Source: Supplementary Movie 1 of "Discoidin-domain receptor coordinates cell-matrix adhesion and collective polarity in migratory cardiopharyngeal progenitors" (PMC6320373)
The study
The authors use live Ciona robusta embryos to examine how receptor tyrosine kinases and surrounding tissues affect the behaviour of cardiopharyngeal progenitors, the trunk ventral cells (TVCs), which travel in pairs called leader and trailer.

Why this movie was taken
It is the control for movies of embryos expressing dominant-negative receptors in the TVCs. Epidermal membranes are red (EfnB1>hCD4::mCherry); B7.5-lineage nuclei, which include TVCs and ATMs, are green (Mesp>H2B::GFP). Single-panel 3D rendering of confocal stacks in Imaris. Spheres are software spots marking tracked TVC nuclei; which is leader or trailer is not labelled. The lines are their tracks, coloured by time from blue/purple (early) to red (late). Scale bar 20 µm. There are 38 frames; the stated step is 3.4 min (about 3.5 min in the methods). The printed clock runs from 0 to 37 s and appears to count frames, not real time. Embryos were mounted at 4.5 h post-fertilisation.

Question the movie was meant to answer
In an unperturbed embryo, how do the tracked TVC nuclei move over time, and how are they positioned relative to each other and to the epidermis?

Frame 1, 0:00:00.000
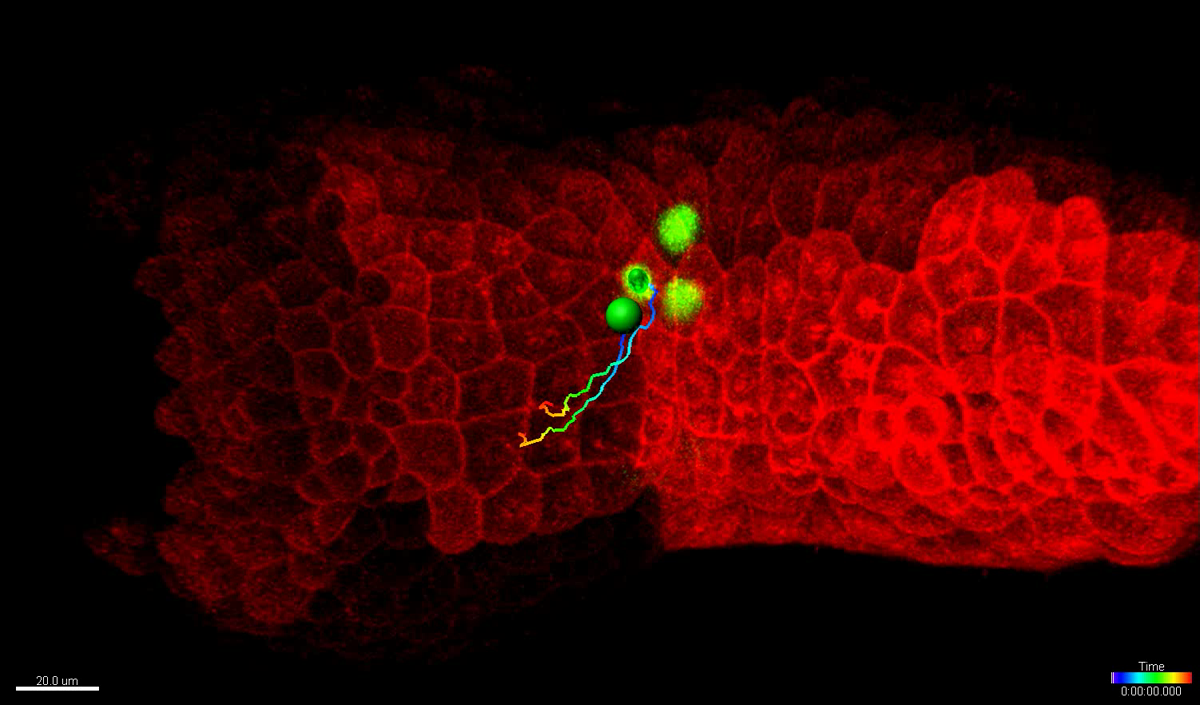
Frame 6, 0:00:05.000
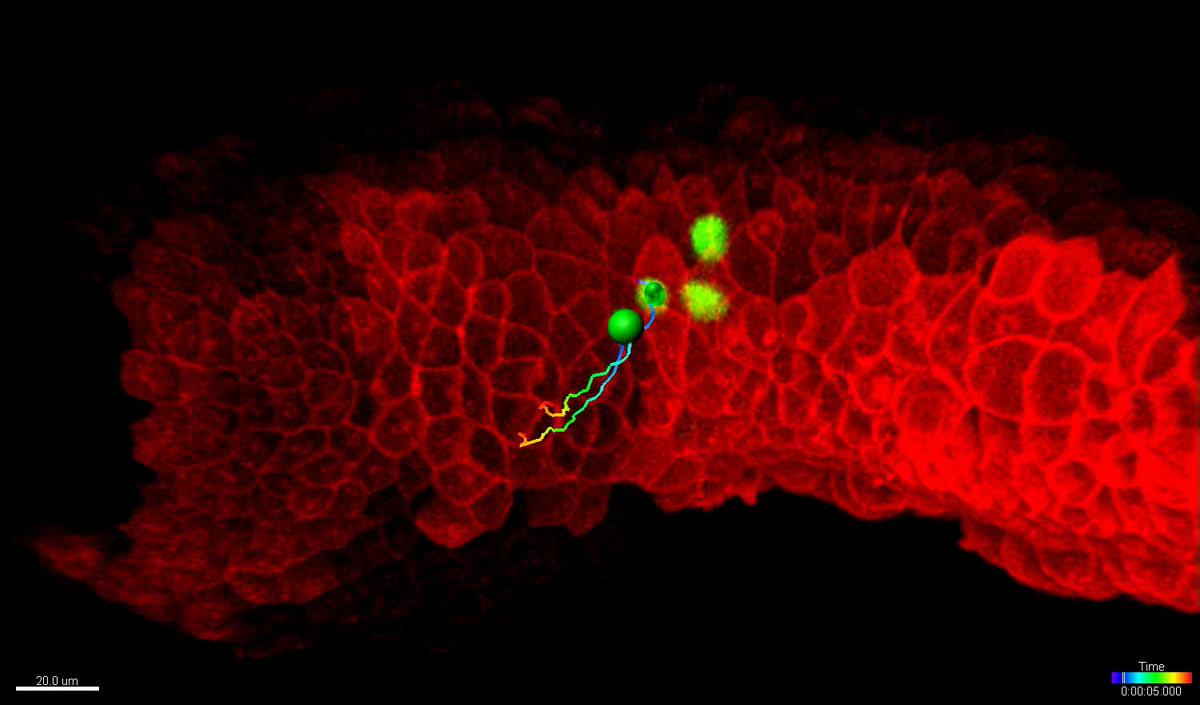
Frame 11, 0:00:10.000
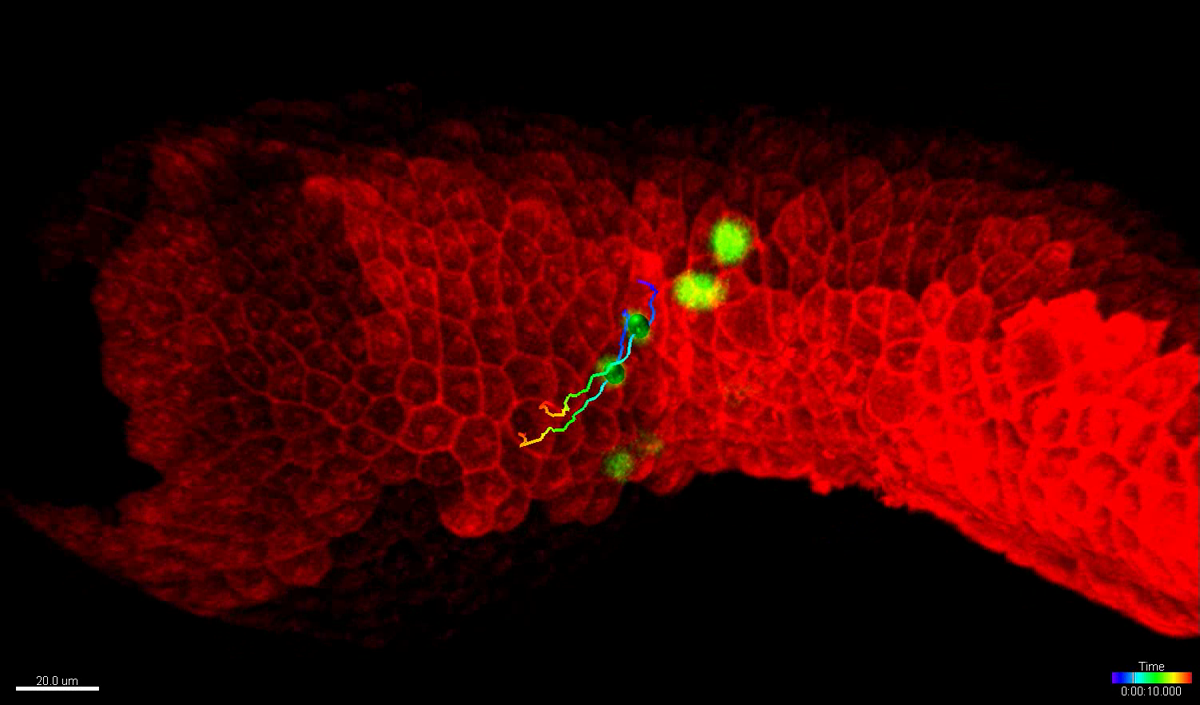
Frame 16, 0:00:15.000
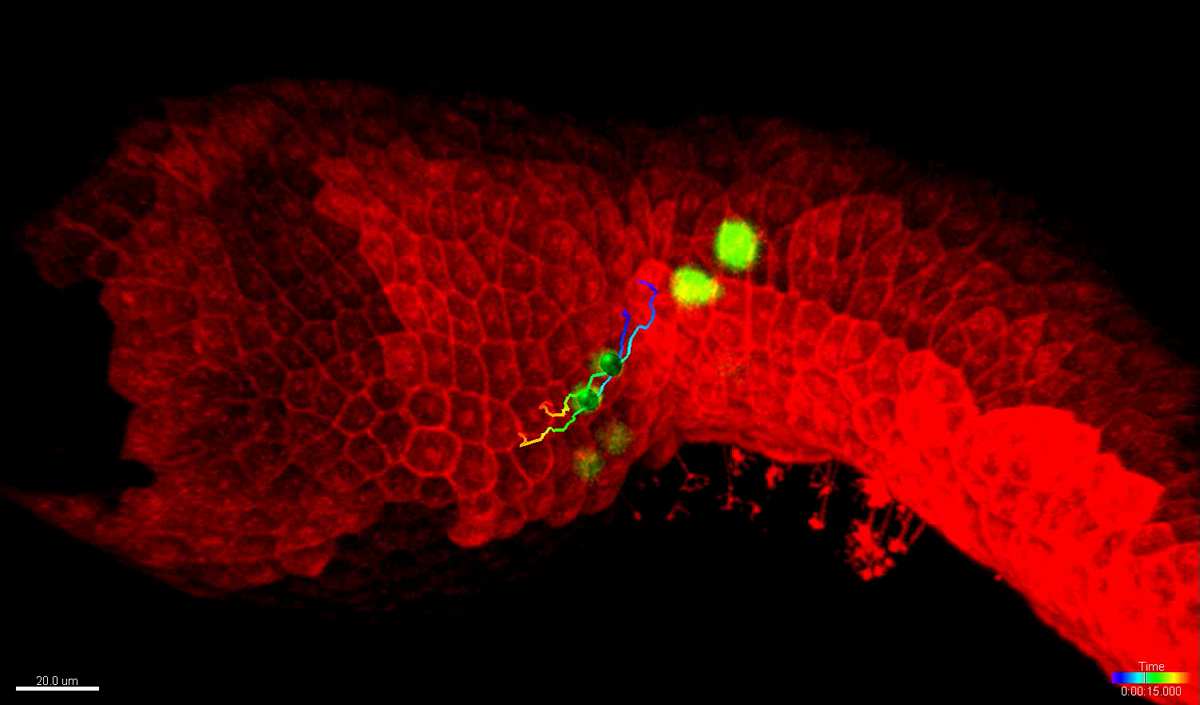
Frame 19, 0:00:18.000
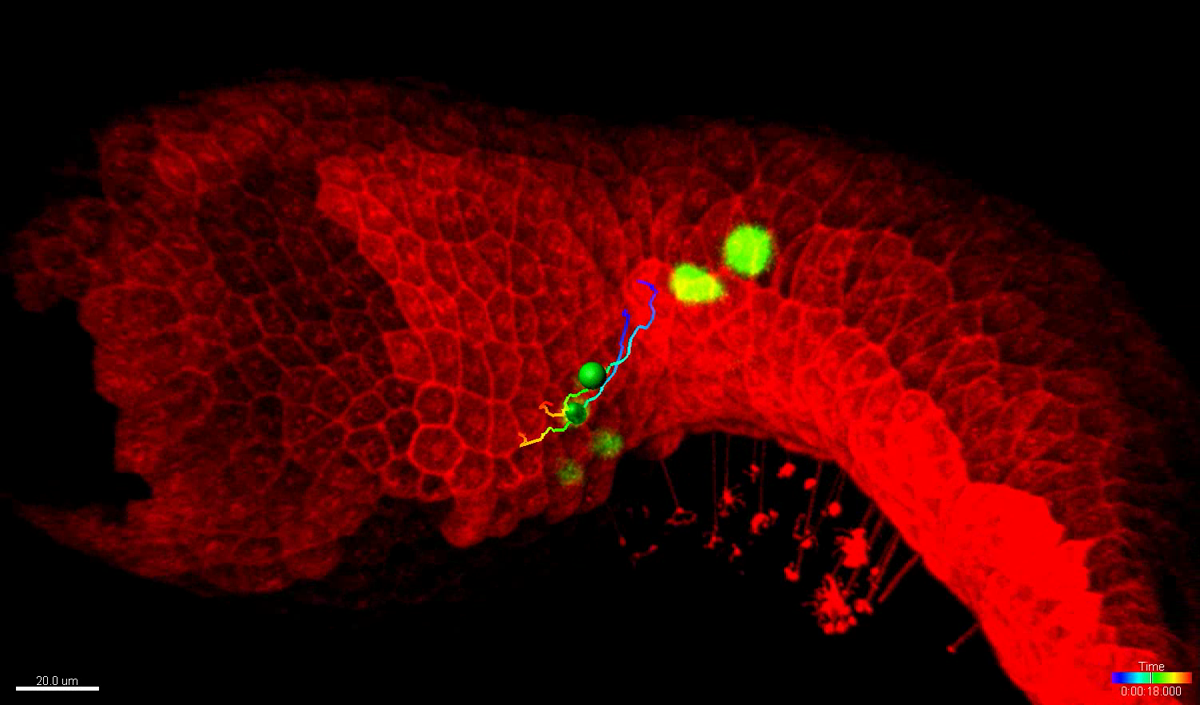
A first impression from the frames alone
The ATM pair turns from a dorsoventral stack into an anteroposterior file, turning fastest as the TVCs leave. Seen: the line joining the two ATM nuclei is almost dorsoventral at first and nearly parallel to the trunk–tail axis by frames 28–31, a turn of roughly 75–85°. Spacing stays around 14–19 µm. By eye it turns about 10° in frames 1–6, about 30° in frames 6–11, then about 10° per five frames. The farther (dorsal) nucleus slides tailward past the nearer one, which moves little. The notes report tailward shifts but not this rearrangement. Inference: rolling about the long axis could shrink the dorsoventral offset but not easily create the anteroposterior one, and local tail bending at the junction looks much smaller than 75°. The ATMs therefore probably shear or intercalate into line as the tail muscle elongates. The fastest turn falls in the interval when the TVCs begin directed migration, so release from the sisters and muscle alignment may be mechanically coupled.

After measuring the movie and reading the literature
Two tail muscle nuclei shift into single file
In sea squirt embryos, the two muscle cells left behind when their heart-forming sisters crawl away change from lying one above the other to lying roughly one behind the other as the tail lengthens, as the source paper's own drawing already shows.

What could not be tested comes first. The movies are fixed renderings without depth, the anterior tail muscle cells (ATMs) carry no membrane marker, and each condition is one embryo. The turn is therefore a 2D result and its cause is open.

The ATMs are the sisters that stay at the tail base when the trunk ventral cells (TVCs) leave. In the control movie the line joining their nuclei goes from -92 degrees in frame 1 to -9 in frame 31, fastest from frame 5 to 10, with spacing of about 13.5 to 19 um. So the observation stands, with two corrections. The tissue bends too: overlying epidermis rotates 20 to 26 degrees the same way, or 40 if only its tailward half is fitted, leaving 57 to 63 degrees, or 43 at the strictest. And the final pair is staggered, 26 to 35 degrees off the local axis. A possible roll in frames 7-11 may exaggerate the early burst, though rolling cannot create the axial offset.

The change appears in 4 of 4 embryos where both ATMs can be followed: control, Ddr-dn, Fgfr-dn and Egfr-dn. The Vegfr-dn movie is not testable. Relative to epidermis, the turns are about +60, +43, -60 and -75 degrees, and no fit region changes a sign. The dorsal nucleus goes tailward in the first two, the ventral in the last two. With one embryo per condition, and two movies already tilted toward their final sense, real variability is only a possibility.

The proposed coupling to TVC release is not supported. Timing fits in the control, but in the Fgfr-dn embryo most of the turn falls in frames 16-26, after the TVCs have moved off, and in the Ddr-dn embryo there is no relative turn until frame 16. Passive carriage by the epidermis fits 1 of 4 and has the wrong sense in the Egfr-dn embryo. I infer that muscle moves relative to epidermis as the tail base narrows and lengthens; active intercalation is neither shown nor excluded.

The source paper already pictures the change. Fig. 1a draws ATMs stacked, then oblique, then in file, and Fig. 4a and Supplementary Fig. 1 show nuclei clustered and later in line. The passages read do not describe or measure it, and Methods use the 'anterior ATM' as a landmark. Passamaneck et al. report only minor early refinements and then an invariant arrangement. The finding is real but ordinary; the open point is whether it is fixed which ATM ends in front, which needs 3D tracks in several control embryos.

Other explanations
1. Tail bending or whole-tissue rotation alone: 0.07. For: contributes 20-54 deg depending on movie and fit, and explains all the on-screen turn of Movie 2 up to frame 16. Against: remaining relative turn of at least 29 deg in 4 of 4, in opposite senses.
2. Roll or depth projection makes most of the turn: 0.15. For: contralateral nuclei appear in the fast interval of main; foreshortening would also give the spacing dip. Against: a roll about the long axis cannot create an axial offset growing from about 0 to 80 px; seen in 4 of 4. It may inflate the frame 6-11 burst. Not testable without stacks.
3. Release by the TVCs drives the turn: 0.05. For: main timing. Against: Movies 2 and 4.
4. Passive strain shared with epidermis: 0.08. Fits 1 of 4.
5. Tracking swap or clipping artefact: under 0.03; nuclei are separate throughout; clipped main frames after 32 excluded.

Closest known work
Nearest: PMC6320373 (source, opened): same cells and same change drawn in Fig. 1a; it gives no angle, timing or comparison of sense between embryos.
PMC1934933 (Passamaneck 2007, opened): Ciona tail muscle makes 'only minor refinements' of position in early tailbud, then keeps an invariant three-row arrangement and lengthens by cell shape without intercalation. Same: nuclei separate as the tail extends. Differs: B7.5 ATMs are not singled out in the passages read, and here one pair changes from stack to near-file. The stages overlap only partly, so this is not a clear contradiction.
PMC8700272 (passages read): calls ATMs stationary and uses them as reference; its Fig. 3A renders ATMs over time, figure not seen.
PMC4356046 (passages) and PMC8688927 (passages): ATM identity and late muscle rows; no ATM turn in the passages read.
Left as new: only the angles, and the possible difference in sense.

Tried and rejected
Automatic outline tangents as sole axis: fail in Movies 2 and 5 (mosaic label, clipping). Epidermal strain as full predictor: fits 1 of 4. TVC-release coupling: fits main, fails in Movies 2 and 4. Starting tilt as predictor of sense: matches Movies 2 and 4 by eye, main starts near 90 deg, so left open. Movie 5 frames 1-2: dim ventral nucleus tracked poorly, so a check starts at frame 3. Fitting only tailward tissue lowers the relative turn in main to 43 and in Movie 2 to 29 deg, reported as the lower bound.

